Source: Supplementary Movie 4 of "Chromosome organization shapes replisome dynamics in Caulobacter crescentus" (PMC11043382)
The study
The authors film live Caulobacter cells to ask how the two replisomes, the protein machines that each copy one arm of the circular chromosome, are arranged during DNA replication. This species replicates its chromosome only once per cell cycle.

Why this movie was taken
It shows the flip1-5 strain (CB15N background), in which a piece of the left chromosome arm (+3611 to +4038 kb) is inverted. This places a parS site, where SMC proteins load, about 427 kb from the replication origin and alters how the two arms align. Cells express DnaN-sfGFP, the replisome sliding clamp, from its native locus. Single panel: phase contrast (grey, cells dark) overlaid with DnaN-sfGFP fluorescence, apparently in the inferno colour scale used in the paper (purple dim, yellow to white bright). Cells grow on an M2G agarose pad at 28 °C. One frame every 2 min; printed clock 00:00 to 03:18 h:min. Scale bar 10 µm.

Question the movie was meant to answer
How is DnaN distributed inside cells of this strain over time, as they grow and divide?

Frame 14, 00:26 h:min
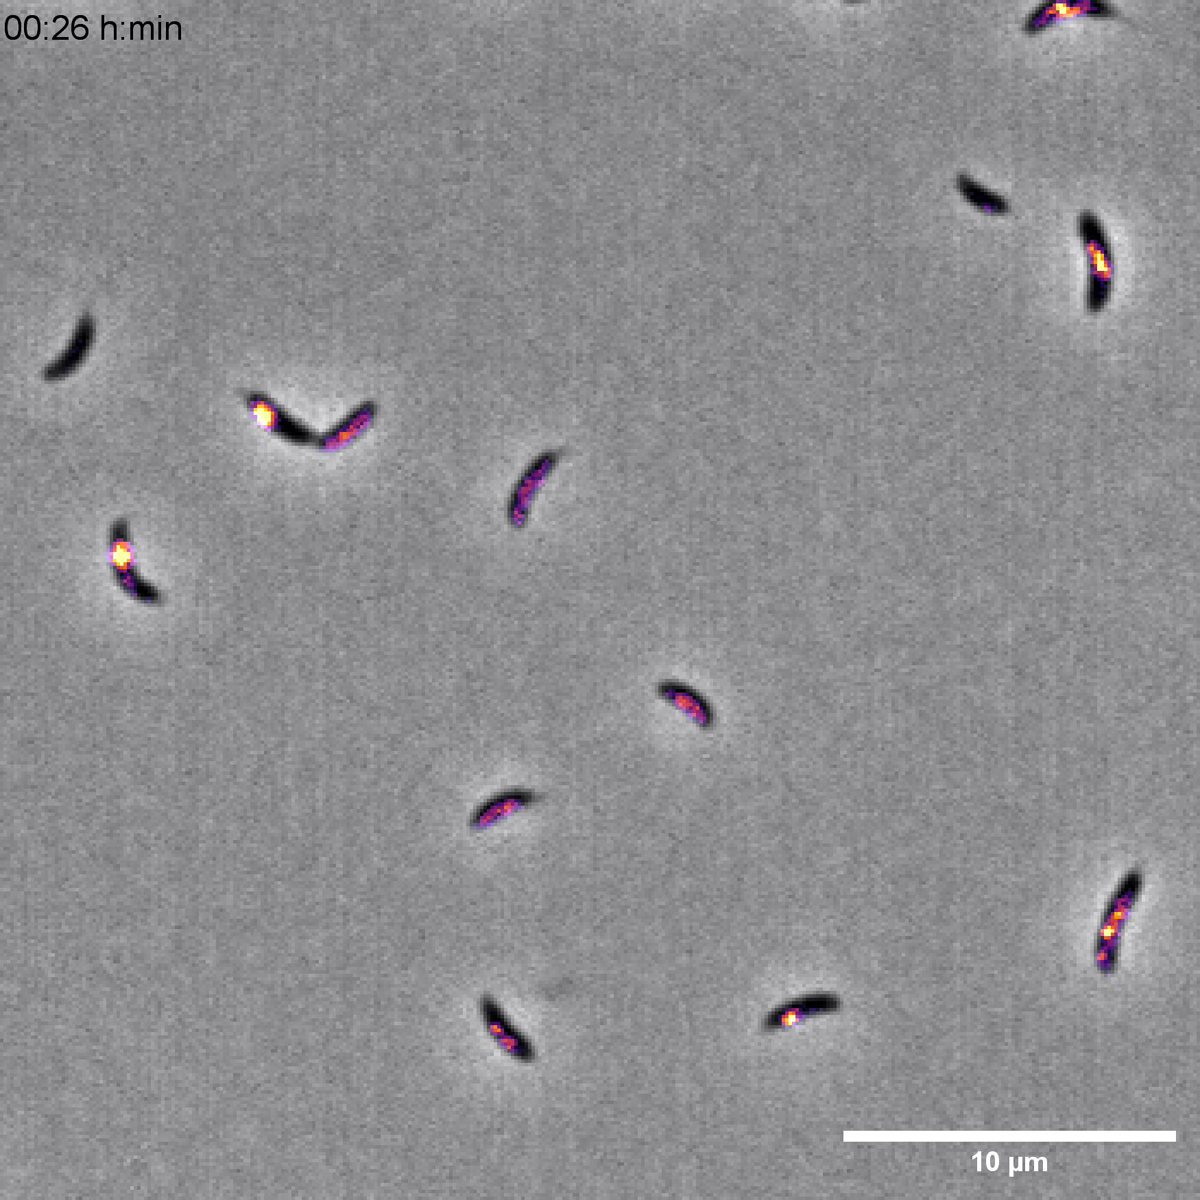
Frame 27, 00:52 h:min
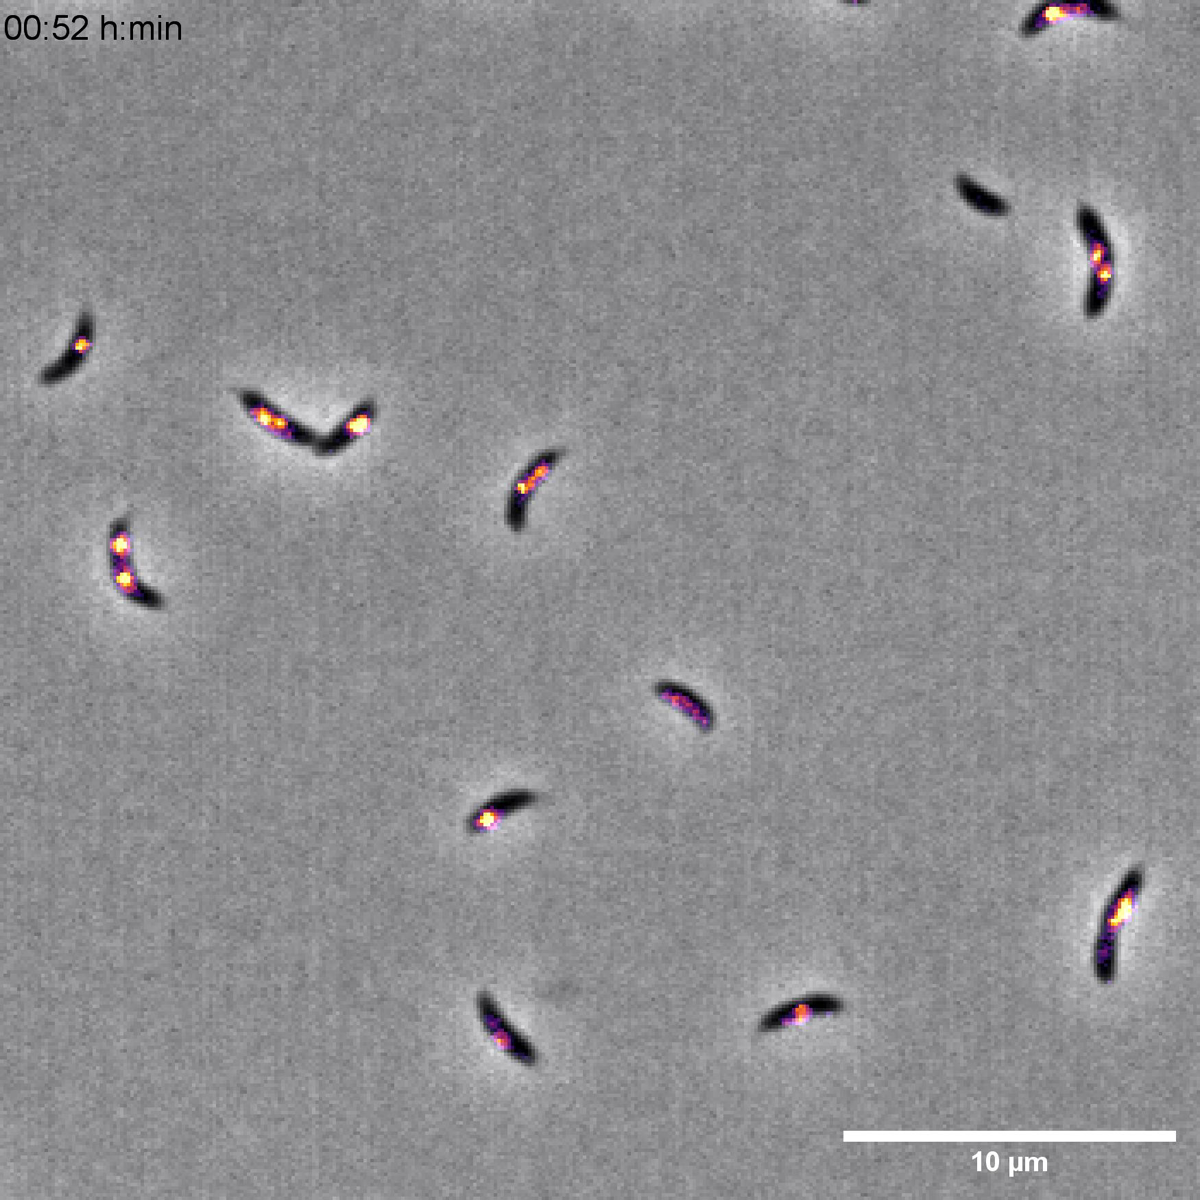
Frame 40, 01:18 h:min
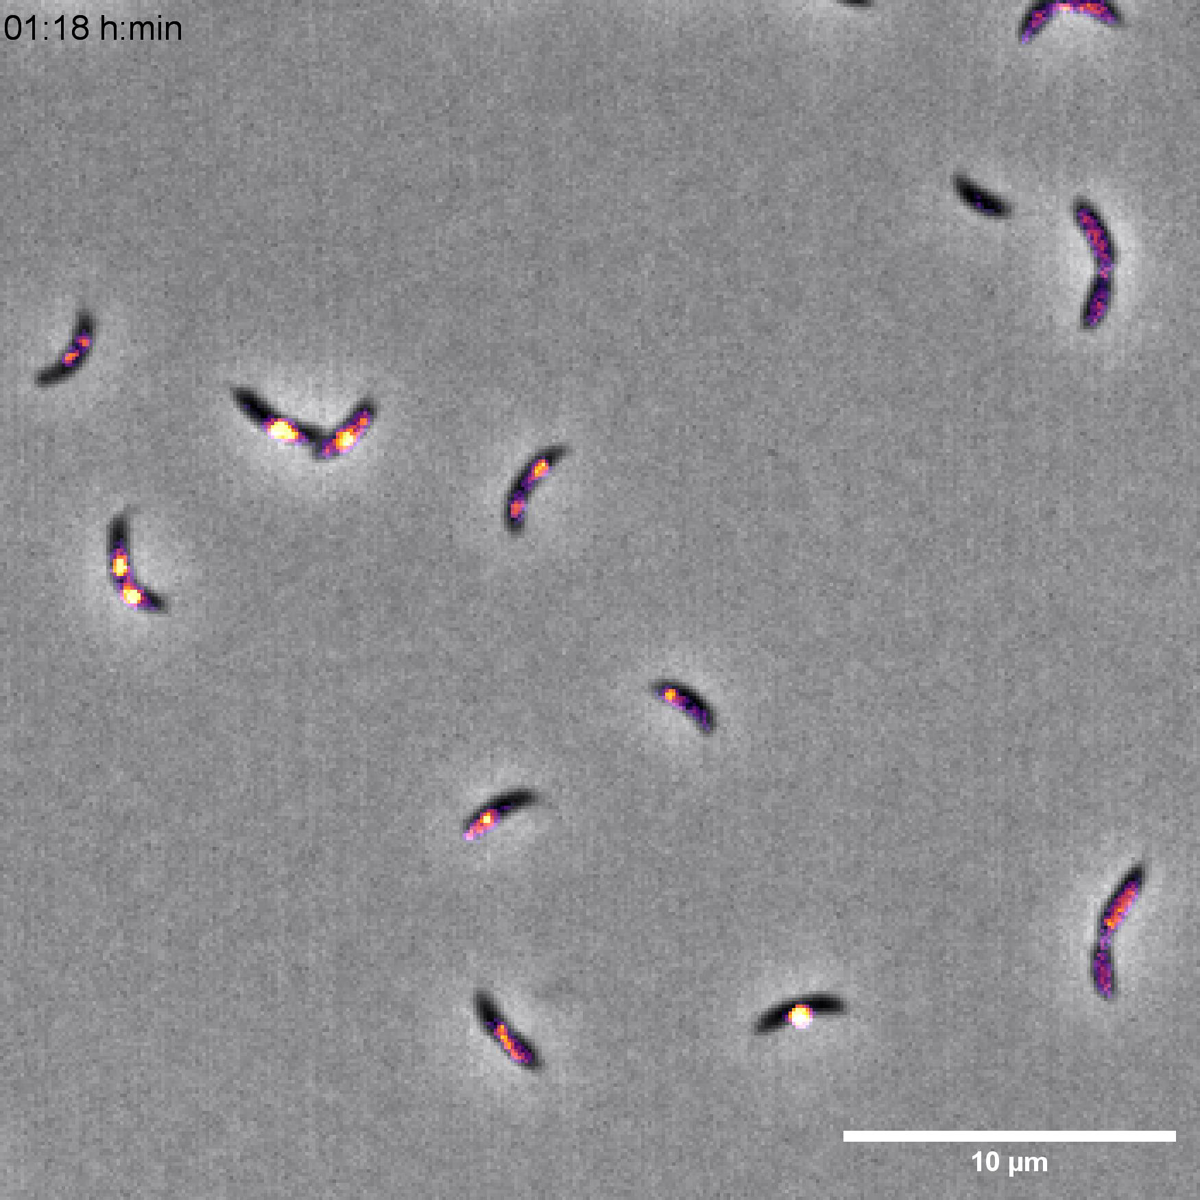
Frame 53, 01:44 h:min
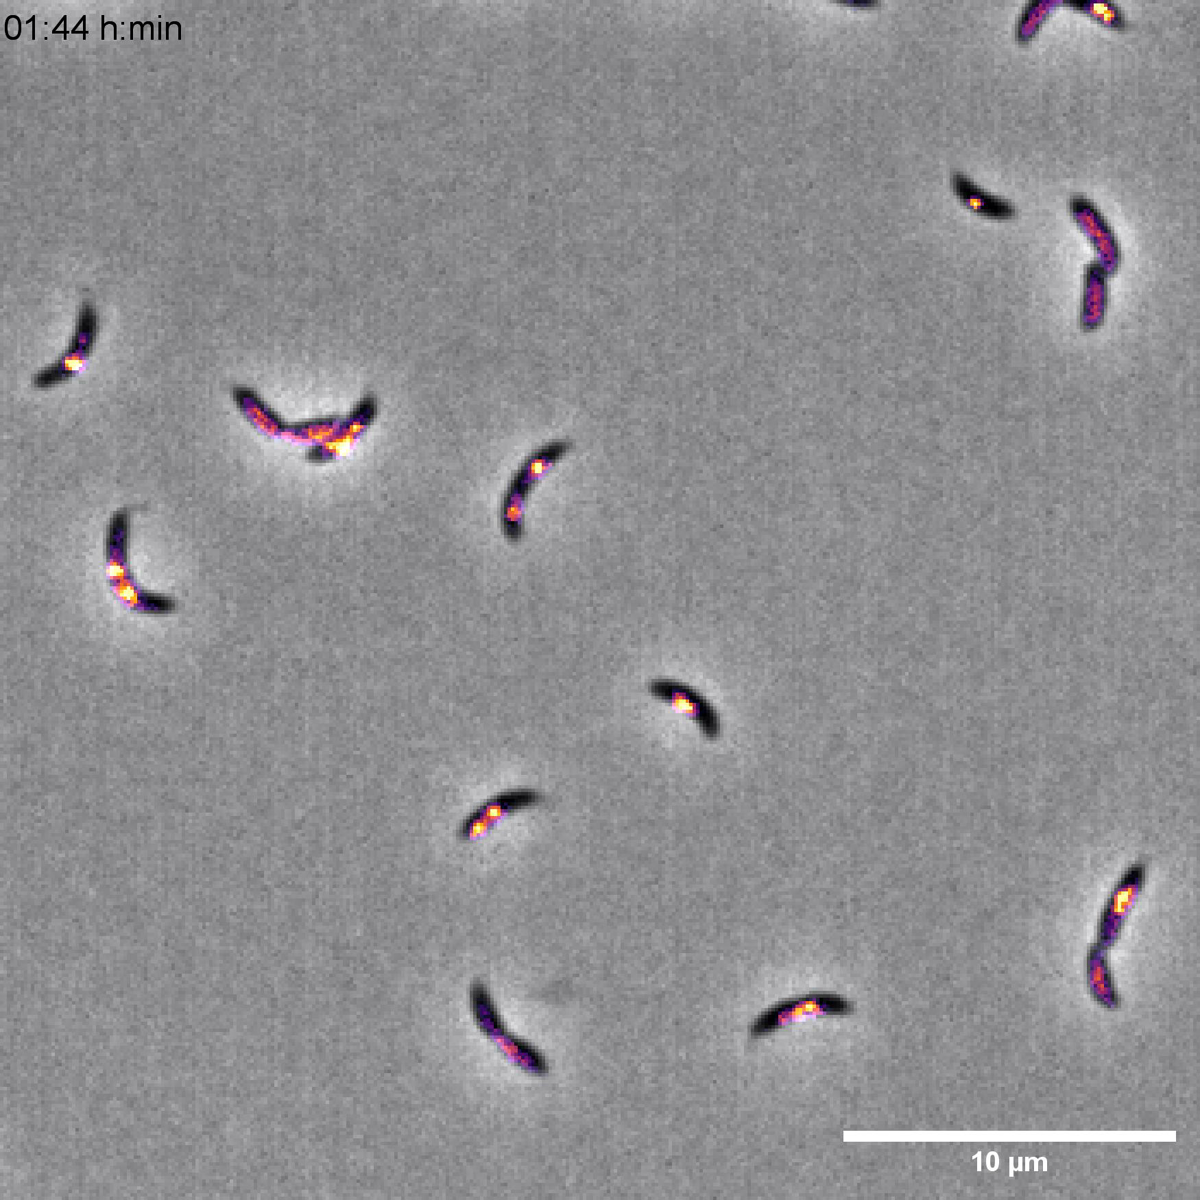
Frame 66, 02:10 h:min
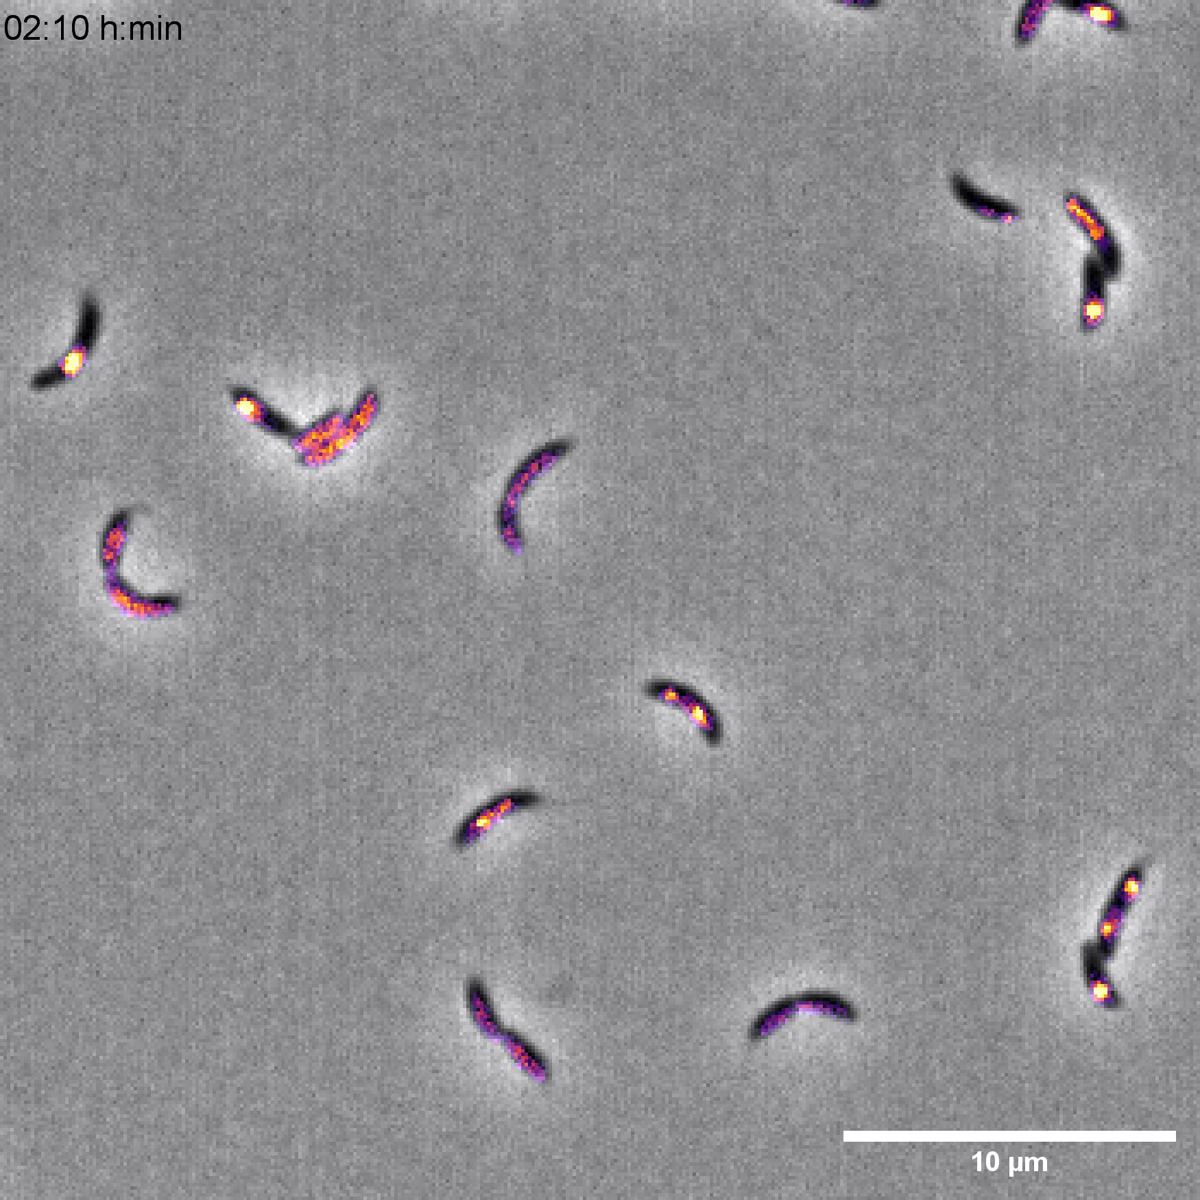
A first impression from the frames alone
The loaded clamp fraction seems high just after initiation, lower while replisomes are apart, and high again at merger. Seen: just after initiation one intense focus sits in an almost dark cytoplasm. In mid-round the foci are weaker and cytoplasmic haze returns, clearest in the central curved cell at 01:30-01:40 and the short curved cell at 01:18-02:10. When the foci rejoin (central curved 02:04, short curved 02:26) the focus is intense and the cytoplasm dark again, only minutes before complete release. Merging two spots raises peak brightness but should not by itself darken the cytoplasm. Inference: more clamps may be loaded when replisomes are together, because they share released clamps or because late synthesis near the terminus retains them, or separated replisomes may cycle clamps differently.

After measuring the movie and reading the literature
Clamp haze mid-replication does not fill cell ends
When the two DNA-copying machines sat apart in six mutant bacteria, the faint clamp-protein glow lay mainly between them and the measurable cell ends stayed mostly dark, so this movie does not show clamps returning to the free pool.

What could not be tested comes first. A display movie cannot separate DNA-bound from free clamps: bright spots are clipped, faint signal is cut off, and FRAP or calibrated z-stacks are needed. What follows is about where the light is.

The reader saw clamps concentrated after initiation, dispersed while the replisomes are apart, and concentrated again at merger. That time course is there. After undoing the colour overlay, the low-intensity level averaged over seven flip1-5 rounds rises from 5% to 29% of the diffuse level and falls to 13% at the end. The central curved cell shows it best.

The reader's inference was that clamps leave DNA while the replisomes are apart. Free clamps should then reach the cell ends, as they do by the second frame after release in 7 of 7 cells. In the six cells with split foci, the ends averaged 3-15% of the diffuse level, and 49 of 57 measurable frames were at or below a quarter; 8 frames were above it and 26 further split frames had no measurable end. Ends were darker in split than in phase-matched unsplit frames in 6 of 6 cells, the opposite of the prediction. That comparison also cuts against a simple story of mine: unsplit mid-round cells have signal away from the focus, which could be trail or pool.

What the light between the foci is remains less certain. A two-spot blur model explains nearly all of it in 3 of 6 cells. Using each focus's own outer side as the blur estimate leaves an excess in 6 of 6 cells (61 of 78 frames), but the one delta-smc cell with enough frames shows none. An earlier metric put one cell's end at 0.37 and gave higher minima in split frames of three cells. Visible density was slightly lower when split in 4 of 6 cells and higher in 2, so a small release below the display floor is not excluded.

Wild type is a useful control: in nine rounds with almost no wide splitting the haze still rises and falls, though earlier. Haze therefore does not require splitting.

The source paper describes the same sequence and attributes dim DnaN in wild type to clamps left on newly segregated DNA (Figs. 1, 3, 4). Its flip1-5 supplementary kymographs could not be opened. In E. coli, bound clamps plateau in number while the bound fraction declines from about 10 minutes after initiation, and split foci dim and then fuse back to their starting brightness.

Overall: a real time course, an unsupported link to replisome spacing, and an ordinary explanation by blur plus residual bound clamps.

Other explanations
(a) Fewer clamps loaded when replisomes are apart (the reader), about 10%. For: visible density in split frames is lower than phase-matched unsplit in 4 of 6 cells (0.93/1.07, 0.88/0.93, 0.82/0.84, 0.86/0.98) and higher in 2 (1.03/0.93, 0.92/0.88); a shift under the display floor would look like this; 8 of 57 split frames have ends above 0.25. Against: ends are darker, not brighter, in split than in phase-matched unsplit frames in 6 of 6 cells; WT has the cycle without wide splitting.

(b) Blur and out-of-focus or unresolved foci alone, with no DNA-bound trail, about 20%. For: two-spot model in 3 of 6 cells, delta-smc cell. Against: same-frame wing excess in 6 of 6 flip1-5 cells, 61 of 78 frames, a modest excess of 27-64% in five... of which cell 11 has only 2 frames; cell 3 is 3.9-fold on 6 frames.

(c) Display scaling or bleaching as the cause, about 3%. Three bright diffuse cells are steady before initiation (CV 0.08-0.10, first/second half 0.93-1.06); the very dim cell 1 is noisy (CV 0.50, 1.22). The floor and clipping do exaggerate contrast.

(d) Free pool varying with replication phase rather than spacing, about 2-5%; not separable from a trail in unsplit frames.

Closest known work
Nearest: PMC11043382 (source, opened): same sequence of states and the residual-clamp explanation, for WT; differs in not applying it to flip1-5 haze or measuring cell ends. PMC4284645 (opened by keyword): in E. coli more than half of clamps are DNA-bound shortly after initiation, the bound NUMBER plateaus until termination, unloading about 195 s; it also reports a decline in the bound FRACTION from about 10 min after initiation in Fig. 3b as total clamp rises, which could by itself give some mid-round haze and partly favours a changing pool. PMC5293282 (opened by keyword): a DnaN focus fissions into two dim foci and fuses back to its initial intensity; same dim-then-bright appearance, other bacteria. PMC8034640 and PMC3836487: abstracts only. Left as new: only the small measurement that cell ends stay mostly dark in six split flip1-5 cells.

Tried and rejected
Whole-interior low percentile as a free-pool readout: it mixes the stretch between foci with the ends; it gives 0.41 split versus 0.13 unsplit in flip1-5 (the reader's impression) while ends alone give 0.10 versus 0.30. Absolute bound fraction: rejected, display floor and clipping. Pre-initiation reference: rejected for dim cells 3, 10, 11. Lowest-window metric: partly disagrees; it counts frames whose foci leave no free end, but I report it as against. My first claim of a clear bridge or trail was narrowed after the two-spot model and the delta-smc result. Automatic round detection missed some rounds; boundaries were set from kymographs.

